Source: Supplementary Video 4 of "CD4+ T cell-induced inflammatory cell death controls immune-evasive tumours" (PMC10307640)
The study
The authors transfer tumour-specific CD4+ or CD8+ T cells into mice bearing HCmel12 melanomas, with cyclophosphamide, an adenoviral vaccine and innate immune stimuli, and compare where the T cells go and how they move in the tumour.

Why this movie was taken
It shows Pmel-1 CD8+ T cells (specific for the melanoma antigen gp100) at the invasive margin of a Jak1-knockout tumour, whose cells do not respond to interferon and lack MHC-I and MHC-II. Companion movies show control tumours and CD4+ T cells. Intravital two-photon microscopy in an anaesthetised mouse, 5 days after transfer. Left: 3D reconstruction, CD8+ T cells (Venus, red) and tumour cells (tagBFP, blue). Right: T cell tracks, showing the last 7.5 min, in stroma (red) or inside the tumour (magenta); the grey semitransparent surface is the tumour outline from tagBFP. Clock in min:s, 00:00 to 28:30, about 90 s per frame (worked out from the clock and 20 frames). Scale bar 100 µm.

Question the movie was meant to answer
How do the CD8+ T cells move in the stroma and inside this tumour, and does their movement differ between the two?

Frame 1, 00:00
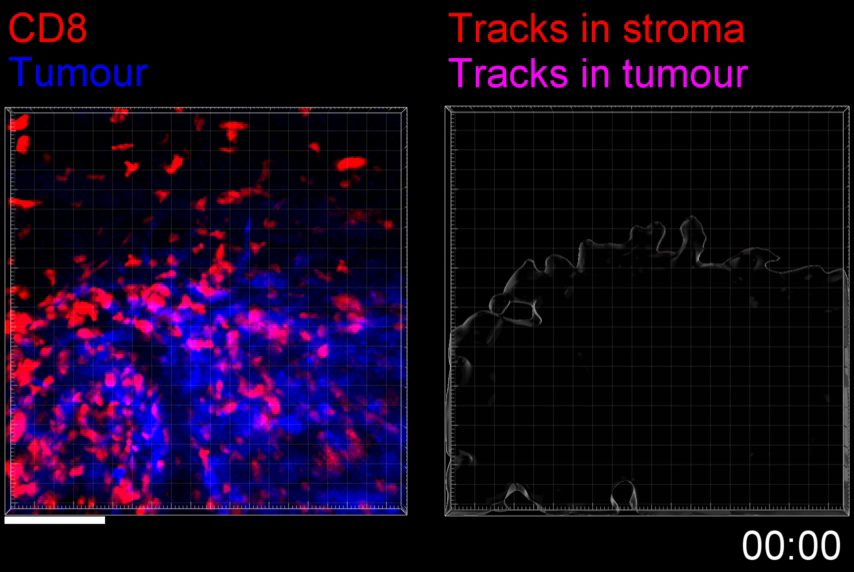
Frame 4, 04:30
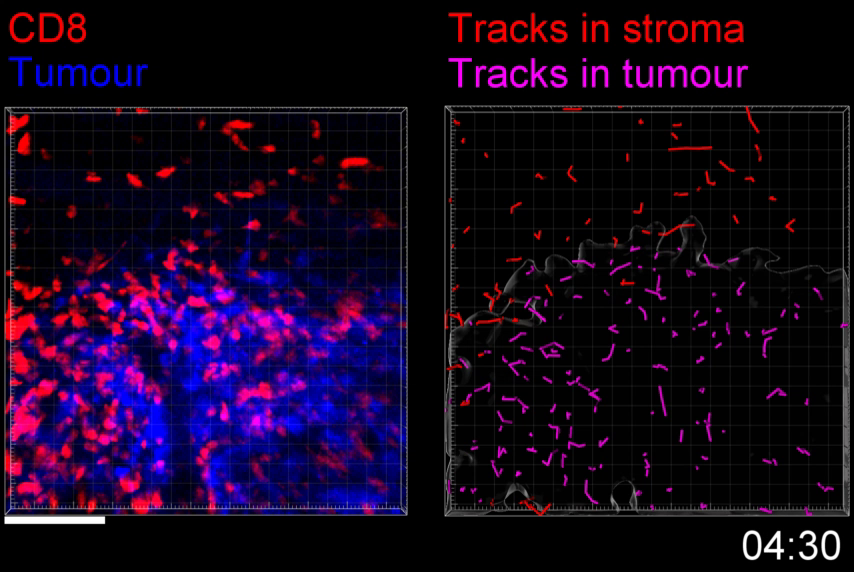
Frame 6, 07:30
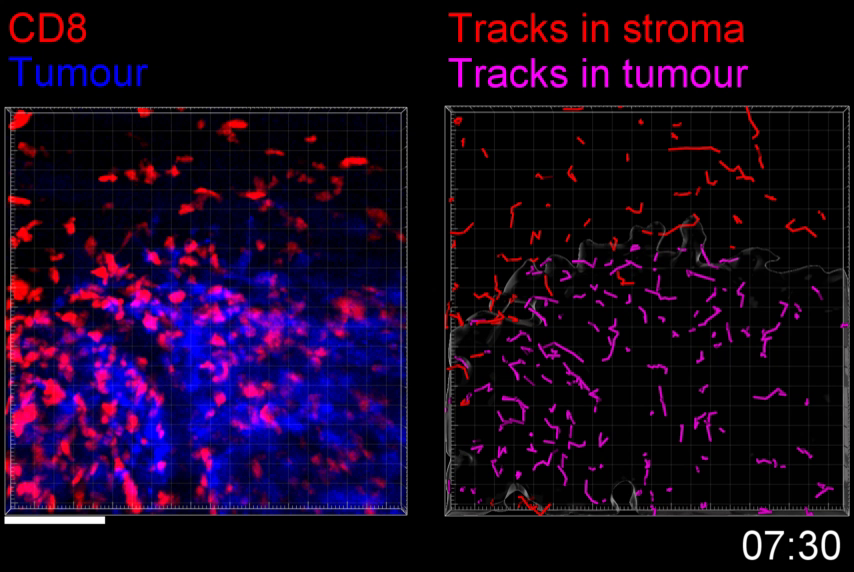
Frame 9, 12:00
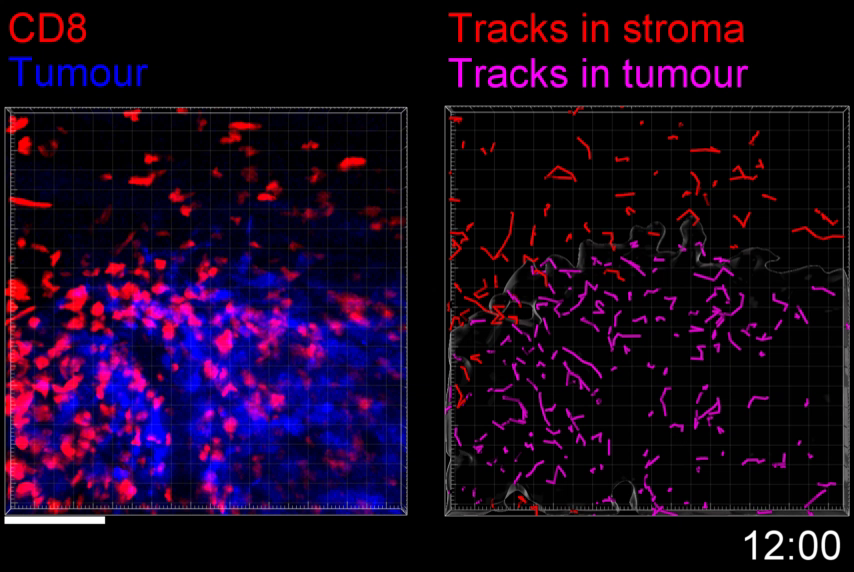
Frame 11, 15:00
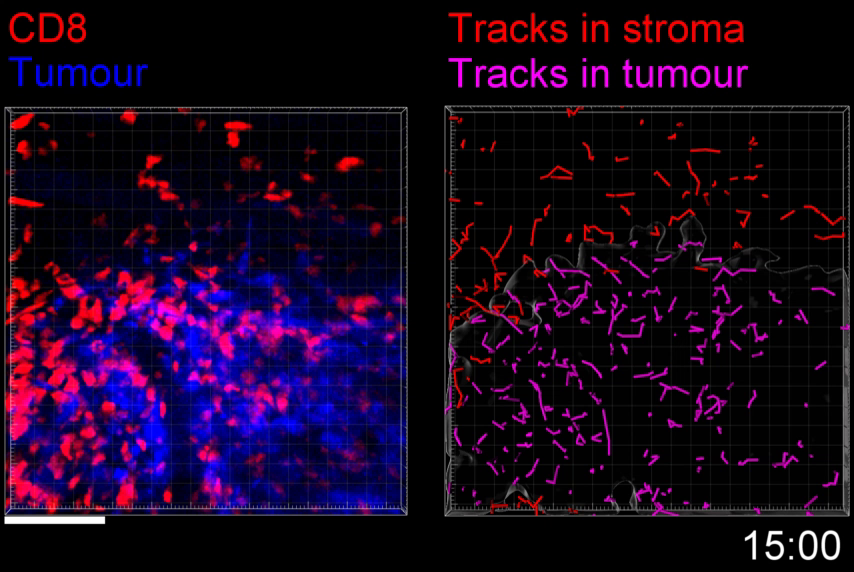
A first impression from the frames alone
An anchored stromal T cell repeatedly extends and retracts along one line, with an apparent cycle near 14 minutes. Seen in frames: the visible tip of this cell is long at the start, short around frames 4-6, longest around frames 8-10, short again around frames 14-15, and long again around frames 17-19, always along the same axis. That is about two cycles, read by eye. The notes recorded stretching and drawing back only late in the movie. Established: migrating T cells commonly alternate runs and pauses and can reverse. Inference: a regular return along one line suggests a tethered rear, a confined channel such as a vessel or fibre bundle, or shuttling between two contacts. Centroid tracking would score this active cell as nearly stationary. The rear lies outside the volume, so different cells could also be visiting the same slot. Two cycles cannot prove periodicity.

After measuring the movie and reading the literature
A T cell shuttles along one line
At the edge of a mouse melanoma, one thin killer T cell (or two in turn) pushed forward and drew back along one narrow line beside a faint strand of tissue, resembling back-and-forth crawling already described in human tumours, with no proof of a regular rhythm.

What cannot be tested comes first. The rear of this cell lies outside the imaged volume, no collagen or vessel signal is shown, and there is one such position in one movie. The cause is therefore unknown.

The movement is real. A kymograph shows a thin CD8 T cell whose tip turns four times along one axis. Its visible length goes 31, 15, 43, 15, 39 and 25 um, at about 4 um/min, an ordinary crawling speed for these cells. Tissue shift is at most 2.5 px, brightness does not follow the length, and four nearby static regions do not move with it.

Confinement to a line is visible. Averaging the tumour channel reveals a faint straight band crossing this stroma, with the cell parallel to its lower edge and three other cells travelling along its upper edge. That the band guides them is inference.

'Anchored' is open. During the first cycle the end at the volume edge stays thick and the front thins as it lengthens (r = -0.74). This excludes a rigid slide and suits a front stretching from a held body. During the second excursion the edge end is itself thin and dim, with the bright part inside, which does not suit a fixed body at the edge. Either the body moved in, or a second cell took the same path. I put back-and-forth crawling at 50%, an anchored front at 25% and two cells in turn at 20%.

The 14-minute cycle is not shown: random-reversal walks do as well in 15-22% of runs. Nor is repeated reversal typical of the neighbours: 1 of 14 longer stromal tracks had two reversals of 10 px. None was found in three companion movies, a weak negative.

The first reader's remark on tracking is half right for this one position. The movie's tracker left a nearly still spot during the advance and recorded a run of about 31 um during the retreat. Nothing follows from one cell about the paper's averages.

The paper plots arrest and speed only. Fig. 2f appears to include this field as a still, but the behaviour is not described in what I read. It is of a known kind: CD8 T cells in human ovarian tumour slices go back and forth in narrow collagen gaps, several times in 20 min. What remains new is at most one example in a live mouse. Raw stacks with a wider field and collagen signal would decide.

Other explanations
(1) Front extending and retracting from an anchored body, about 25%. For: edge end constantly thick and bright through frames 1-14, front thins as it extends. Against: in frames 15-18 the edge end becomes thin and dim while the bright part is inside, so a fixed body at the edge does not fit the second excursion; rear never seen.
(2) Two cells using one path in turn, about 20%. For: frame 15 object thin and dim, second excursion thinner and dimmer; two cells do follow each other on the line about 30 um above. Against: tip position continuous (26, 24, 34).
(3) Drift, focus, breathing, or passive movement in a vessel, about 5%. Drift and focus tests came out against; passive flow untested.
Regular oscillator of about 14 min: under 5% as an add-on to any of these; the test did not support it.

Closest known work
PMC4600956 (opened) is the nearest: resident CD8 T cells in human ovarian tumour slices show 'back and forth' migration, repeated within a 20 min recording, in 20-40% of motile tracks in 4 of 9 tumours, in collagen gaps of 4-7 um. Same: CD8 T cells, tumour stroma, straight line, repeated reversal, timescale, cell width about 6-7 um. Differs: human slices ex vivo with SHG. What is left as new: only a possible single example in a live mouse with transferred cells.
PMC7393769 (opened by passages): Th1 cells follow fibronectin fibres in inflamed mouse dermis; no such reversal in passages read.
PMC5360706 (opened by passages): review; collagen as barrier and guide for T cells.
PMC4262208 (abstract only): amoeboid cells in channels persist one way, a contrast.
PMC1073691 (requested, not available): not used.

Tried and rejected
Rejected as causes: drift, focus or brightness, repeated frames, co-movement with four neighbouring regions. Rejected claims: 14 min periodicity; rigid sliding in frames 1-14, which my first version leaned towards; width 'little changed', also in my first version (length against mean width r = -0.67). My first version gave shuttling 75%; lowered to 50%. Its 94% orientation figure counted repeated frames of the same cells; replaced by linked objects. Corrected: scale in a check and panel offset in a check. Inconclusive: identity across frames 14-16; search of other movies.

